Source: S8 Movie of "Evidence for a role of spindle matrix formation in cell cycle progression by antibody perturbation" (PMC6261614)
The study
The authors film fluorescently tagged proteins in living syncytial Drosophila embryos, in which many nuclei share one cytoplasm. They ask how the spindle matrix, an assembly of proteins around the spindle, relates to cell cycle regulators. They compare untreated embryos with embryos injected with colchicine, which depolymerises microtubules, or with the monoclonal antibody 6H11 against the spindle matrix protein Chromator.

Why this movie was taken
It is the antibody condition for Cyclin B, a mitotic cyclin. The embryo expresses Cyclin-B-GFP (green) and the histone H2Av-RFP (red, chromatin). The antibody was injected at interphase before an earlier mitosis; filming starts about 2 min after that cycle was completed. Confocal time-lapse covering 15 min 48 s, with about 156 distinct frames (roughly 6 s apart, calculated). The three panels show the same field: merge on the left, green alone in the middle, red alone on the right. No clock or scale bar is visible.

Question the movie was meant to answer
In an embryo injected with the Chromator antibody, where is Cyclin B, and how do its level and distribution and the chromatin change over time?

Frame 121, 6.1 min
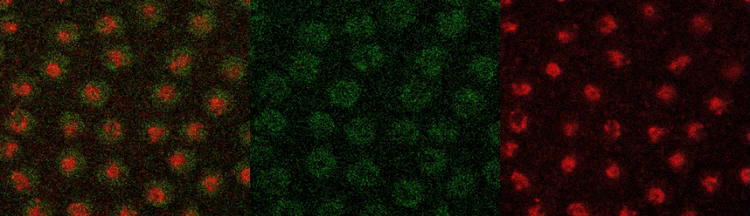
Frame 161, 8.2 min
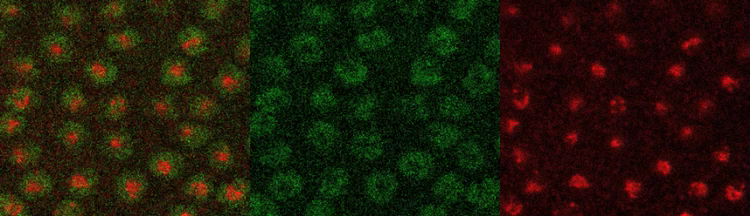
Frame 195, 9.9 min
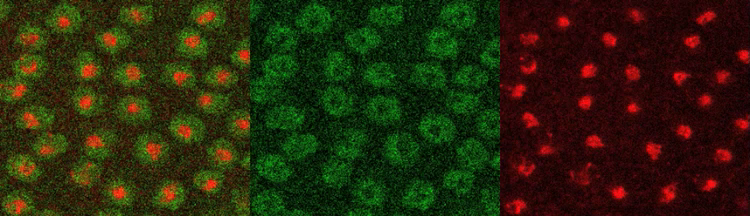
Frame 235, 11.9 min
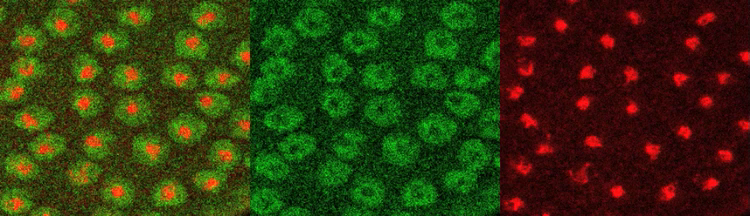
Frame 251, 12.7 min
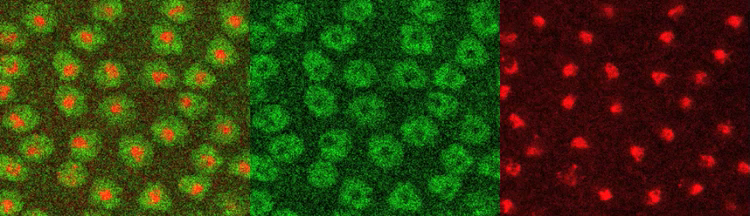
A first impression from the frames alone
Most of the Cyclin B rise comes after the chromatin has condensed, and has no visible effect on it. Frames: the main H2Av compaction is over by roughly 6-8 min, with only slight tightening later. The successive rises in the notes multiply to about a threefold further gain in Cyclin B excess from 6.1 min to the end. No spindle-shaped domain, alignment or broad loss follows. Known: Cyclin B abundance does not report Cdk1 activity. Inference: either Cdk1 stays inhibited or mislocalised after partial activation, or a step after Cdk1 is missing. The dose reached might exceed that at which an untreated nucleus enters mitosis.

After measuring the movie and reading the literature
Cyclin B keeps rising after chromatin has condensed
In one fly embryo blocked by a Chromator antibody, about three quarters of the gain in nuclear Cyclin B-GFP came after most of the chromatin condensation, but the surrounding cytoplasm brightened at least as much, so the nuclei did not become richer in Cyclin B relative to their surroundings.

What cannot be tested comes first: there is no Cdk1 sensor, no second antibody-injected Cyclin B embryo, no matched imaging, and nuclei were not tracked individually. The cause of the block is untested.

In the one embryo available, the order of events is as the first reader saw. Averaged over 16-24 nuclei per frame, chromatin had made 73% of its area loss by 6.1 min but Cyclin B-GFP only 24% of its final excess over cytoplasm; by 8 min the figures were 93% and 34%. The excess then grew 3.6-3.9 fold. Chromatin still shrank 9-16% in each later stretch. No rim, kinetochore or spindle-like pattern followed.

The meaning changes once the cytoplasm is measured. It brightens 5.4 fold after 6 min, and the nucleus/cytoplasm ratio, 2.3 at 4 min, drifts to 1.9. A nucleus near breakdown in the untreated movie has about 2.0. The late gain is thus mostly a brightening of the field that all nuclei share. Continued synthesis in an embryo that does not reach the stage of destruction is the simplest biological reading, and is inference.

Several measurements go against reading this as biology. Red brightness steps at frames 161-163 and 211-213, and a sixfold rise of red cytoplasm that bleed-through does not explain, point to imaging changes. The colchicine control also wanders in brightness. Background light in green could make the falling ratio false. Early ratios suffer from black clipping and from chromatin filling the nucleus. Constant green variance/mean, and a last five minutes that brighten without a red chromatin gain, argue that drift is not everything.

The late rise is also less special than it looks. In the untreated embryo, ring signal and condensation run together, but over chromatin about half the Cyclin B gain follows the area floor, after breakdown. Chromatin ends near 0.36-0.38 of its starting area in both movies, so it may have little room to respond.

The reader's Cdk1 explanations remain possible but untested, and a dose above the normal entry level gets no support from the ratio.

The paper already reports and plots the continuing nuclear rise in condensed, arrested nuclei (Fig 5D-F, S3 Fig). What it leaves out is the timing against the end of condensation, the cytoplasmic rise and the non-rising ratio. Condensation without envelope breakdown is known in human cells lacking cyclin B and Greatwall. The observation is sound for one embryo, mostly already in the source, and weak as evidence about mechanism.

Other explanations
1. Imaging drift (excitation, depth, refocusing, background light) as main cause. FOR: red steps; red-cytoplasm rise; wandering S6 control. AGAINST: last 5 min without red chromatin gain; constant variance/mean. Likelihood 0.4 as main cause; near certain as a contributor.
2. First reader: Cdk1 inhibited or mislocalised after partial activation, or a later step missing. FOR: condensed chromatin, no rim, kinetochore or centrosome Cyclin B; Polo not imported (source text). AGAINST: nothing; no activity readout. Untested; can hold together with the best explanation or with rival 1.
3. Dose exceeds normal entry level. Relative enrichment at the end (1.90-1.91) is not above S5 near NEB (about 2.0) or S6 (1.6-1.9). No support in relative terms; absolute levels not comparable.
4. Chromatin area is at its floor, so more Cyclin B could not show an effect on area. S5 falls to 0.36 of its start at about NEB, S8 to 0.38. Likely (0.6), compatible with all of the above; residual shrinkage in S8 speaks mildly against a complete floor.

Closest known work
Nearest: PMC6261614 (source, opened): same movie, reports and plots the continued nuclear rise in condensed, arrested nuclei. Left as new: only the order against the end of condensation, the cytoplasmic rise and the non-rising ratio, in one embryo.
PMC7265243 (opened): human cells lacking cyclin B plus Greatwall or ENSA/ARPP19 condense but over 90% of mitotic cells fail NEBD. Same: condensation separable from NEBD. Differs: Cyclin B absent there, abundant here.
PMC4331435 (opened): in interphase-arrested fly embryos injected Cyclin A, not Cyclin B, drives ER reorganisation. Same: Cyclin B supply alone does not drive that mitotic event. Differs: injected protein, ER readout.
PMC13434721 (abstract only): condensation raises envelope tension needed for cyclin B1 nuclear entry. Differs: normal entry, no such arrest.
PMC7072204, PMC10670764 (abstracts only): fly spermatocytes, blocked Cyclin B export with no Cdk1 activation. Differs: cell type and cause.
PMC7608951 (opened, no matching passage): not a test.

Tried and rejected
Green detector-gain or contrast ramp as sole cause: rejected by constant variance/mean. GFP bleed-through as source of rising red cytoplasm: in the last 5 min the red step from nuclear annulus to cytoplasm stays about 14 while the green step grows 45 -> 70. Refocusing as sole cause: trend persists within each stretch. Steady brightening as a generic effect of the antibody: not in S1 or S14, although the S1 ring around chromatin also rises 16 -> 51 as chromatin compacts, which shows the ring's geometric bias as well as any nucleoplasmic Chromator. Absolute comparison with S5 or S6: abandoned. S14 threshold values after frame 201 not used (threshold jumps to field edge). Not done: tracked per-nucleus counts.

